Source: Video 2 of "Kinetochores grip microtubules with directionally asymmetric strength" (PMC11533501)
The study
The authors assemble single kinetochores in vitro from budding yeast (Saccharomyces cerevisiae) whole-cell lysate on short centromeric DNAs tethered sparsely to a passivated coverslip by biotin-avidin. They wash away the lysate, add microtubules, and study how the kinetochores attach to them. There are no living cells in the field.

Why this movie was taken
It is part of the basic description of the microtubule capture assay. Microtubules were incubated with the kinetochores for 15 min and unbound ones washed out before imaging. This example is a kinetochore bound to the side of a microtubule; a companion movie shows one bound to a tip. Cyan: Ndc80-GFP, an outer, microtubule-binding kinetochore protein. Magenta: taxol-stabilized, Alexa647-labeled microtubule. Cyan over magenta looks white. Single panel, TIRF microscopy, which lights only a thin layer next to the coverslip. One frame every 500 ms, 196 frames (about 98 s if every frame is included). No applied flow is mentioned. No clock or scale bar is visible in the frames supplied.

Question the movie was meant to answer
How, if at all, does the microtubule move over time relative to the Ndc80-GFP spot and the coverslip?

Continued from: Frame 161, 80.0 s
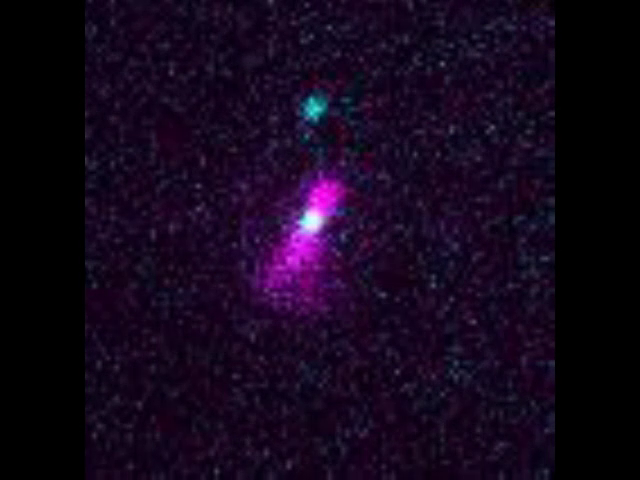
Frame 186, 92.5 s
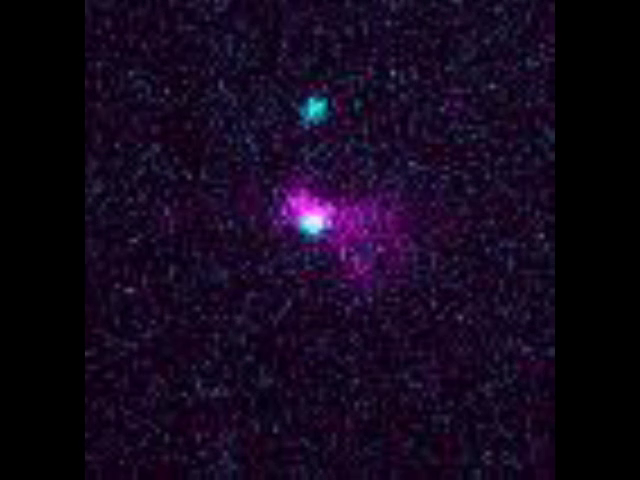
The kinetochore keeps its side-on grip while the microtubule makes a near end-for-end turn by back-and-forth steps. From 80.0 to 85.0 s the long arm rocks irregularly, sweeping away from its 80.5 s direction by up to about 95° and reversing twice by roughly 25-35°. From 85.0 to 89.0 s it then turns about 120°, nearly all in one sense, toward the second kinetochore. It fans out at 89.5 s and by 90.0 s has swung back about 65°, after which it stays within about 10° until 92.0 s. A pause of 2 s can arise by chance in thermal rotation; a brief surface contact is possible but not shown.

At 92.5 s the long arm breaks out of this calm and is smeared into a dim fan at least 50-60° wide, while the short arm stays compact and bright. The long arm's outer length sweeps a larger area, diluting its signal; some tilt out of the illuminated layer may add to this.

The microtubule lies along nearly the same line at 80.0 and 88.5 s but with its ends exchanged. Ndc80-GFP is on the lattice both times, yet the short arm looks clearly shorter at 88.5 s. A channel offset fixed to the coverslip predicts this. Its recovery by 90.5 s also argues against lasting slippage, so the kinetochore seems to resist sliding while permitting rotation.

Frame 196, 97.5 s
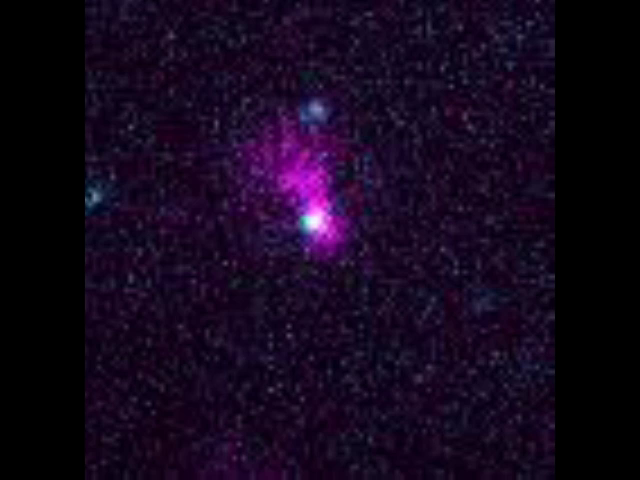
The kinetochore is still holding the microtubule's side at the end of the movie, and the filament is still swivelling. After swinging away to 93.0 s, the long arm reverses, turns about 30° between 93.5 and 94.0 s, then roughly 90° more by 95.0 s, where it forms a branched fan converging on the bound Ndc80-GFP spot. From 95.5 s to the end it rocks by only 10-15° close to the second kinetochore's direction, sharpening into a straight rod at 96.5 s before it fans out again at 97.5 s.

Its tip is not held by the second kinetochore, which it probably still does not quite reach. That kinetochore's Ndc80-GFP signal dims in the last few seconds. The same spot dimmed and recovered near 40 and 66 s, so bleaching, protein loss and a passing fluctuation remain possible.

The GFP spot appears about a quarter of the way along at both 94.0 and 96.5 s, off the lattice in the same direction relative to the coverslip. With one constant channel offset allowed for, the kinetochore holds the filament about 30% of the way along in every sharp view since it came free, varying by only about 1% of its length. Over the movie, the kinetochore acts as a compliant pivot: its microtubule-binding proteins, probably Ndc80 above all, grip the lattice firmly enough to prevent clear slippage while its linkers or DNA anchor permit thermal rotation.

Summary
A kinetochore assembled on coverslip-anchored centromeric DNA holds a microtubule by its side. Ndc80 probably grips the lattice, while the DNA anchor or protein linkers let the filament turn. From 0 to 30.5 s the microtubule is nearly still, rocking by only a few degrees about a point within its long arm, not about the kinetochore. Within the next half second it breaks free, and it swings about 180° by 34.0 s around the stationary Ndc80-GFP spot. From 35 s to the end it turns back and forth irregularly, sweeping up to about 110° within a second, with short pauses such as 64.0-65.5 and 90.0-92.0 s. The long arm often blurs into a fan converging on the kinetochore, so the filament moves within single exposures. Thermal forces probably drive this: the turns are about equally frequent in both directions, all directions are visited, and the angular spread grows as expected for random rotation blurred by the exposure. In the paper's movie with applied flow, by contrast, a side-bound filament mostly stays within several degrees of the flow axis. The kinetochore never releases the filament, and progressive sliding is not seen. The long arm repeatedly points at a second Ndc80-GFP spot (as at 42.5, 46.5-47.0 and 72.0 s) without being held.

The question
The microtubule pivots about the Ndc80-GFP spot, which stays fixed on the coverslip, and does not visibly travel along or away from it. The movie answers this clearly for rotation: 30.5-34.0 s shows the near end-for-end turn, 35.0-37.0 s the reversals, and 52.0-54.0 and 75.0-80.0 s further wide swings. It is also fairly clear for sliding. The spot appears between about a fifth and two-fifths of the way along, but that variation follows orientation, and one fixed offset between the two channels removes it: the kinetochore then sits about 30% of the way along, varying by about 1% of the filament's length. Slips smaller than a few per cent remain possible. A later methods paper on this assay likewise describes side-attached microtubules as rotating around the kinetochore like a propeller and staying in focus (PMC12833015). One filament cannot show that thermal motion is the only cause, or which protein bears the attachment.

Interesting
1. The microtubule is nearly still for about 30 s, then swivels freely. The early rocking is centred about a third of the filament's length from the kinetochore, and the later rotation on the kinetochore itself. That favours a second, unlabelled contact between the long arm and the coverslip that let go at 30.5 s, over loss of a rotation-limiting bond in the kinetochore. The contact itself is not seen. Stronger surface passivation, or locating the pivot in many filaments before and after release, would test it.

2. The second kinetochore does not retain the passing tip. The two appear to touch, but with the channel offset allowed for the tip falls about an eighth of a filament length short, probably 0.2-0.3 µm if the spots are diffraction-limited. Ndc80 in this assay lies only tens of nanometres from its tether point (PMC12833015), so these passes probably do not test capture at all. The failure to hold is fairly certain; the cause rests on the alignment. Beads visible in both channels and a slightly longer filament would test it.

3. The kinetochore permits wide rotation without obvious recoil, yet resists sliding. By 80 s the filament has gained about two net turns in one sense, so little torsional resistance builds up. The swivel could lie in the DNA anchor, the linkers or the Ndc80 coiled coil. The contrast is secure, its location speculative. In yeast cells Ndc80 is essential for side-on attachment while Dam1 acts mainly at the tip (PMC9344824), so Ndc80 is the likelier grip here, but Dam1 is not labelled. Torsionally constrained DNA, Ndc80 hinge mutants and Dam1 depletion would test it.

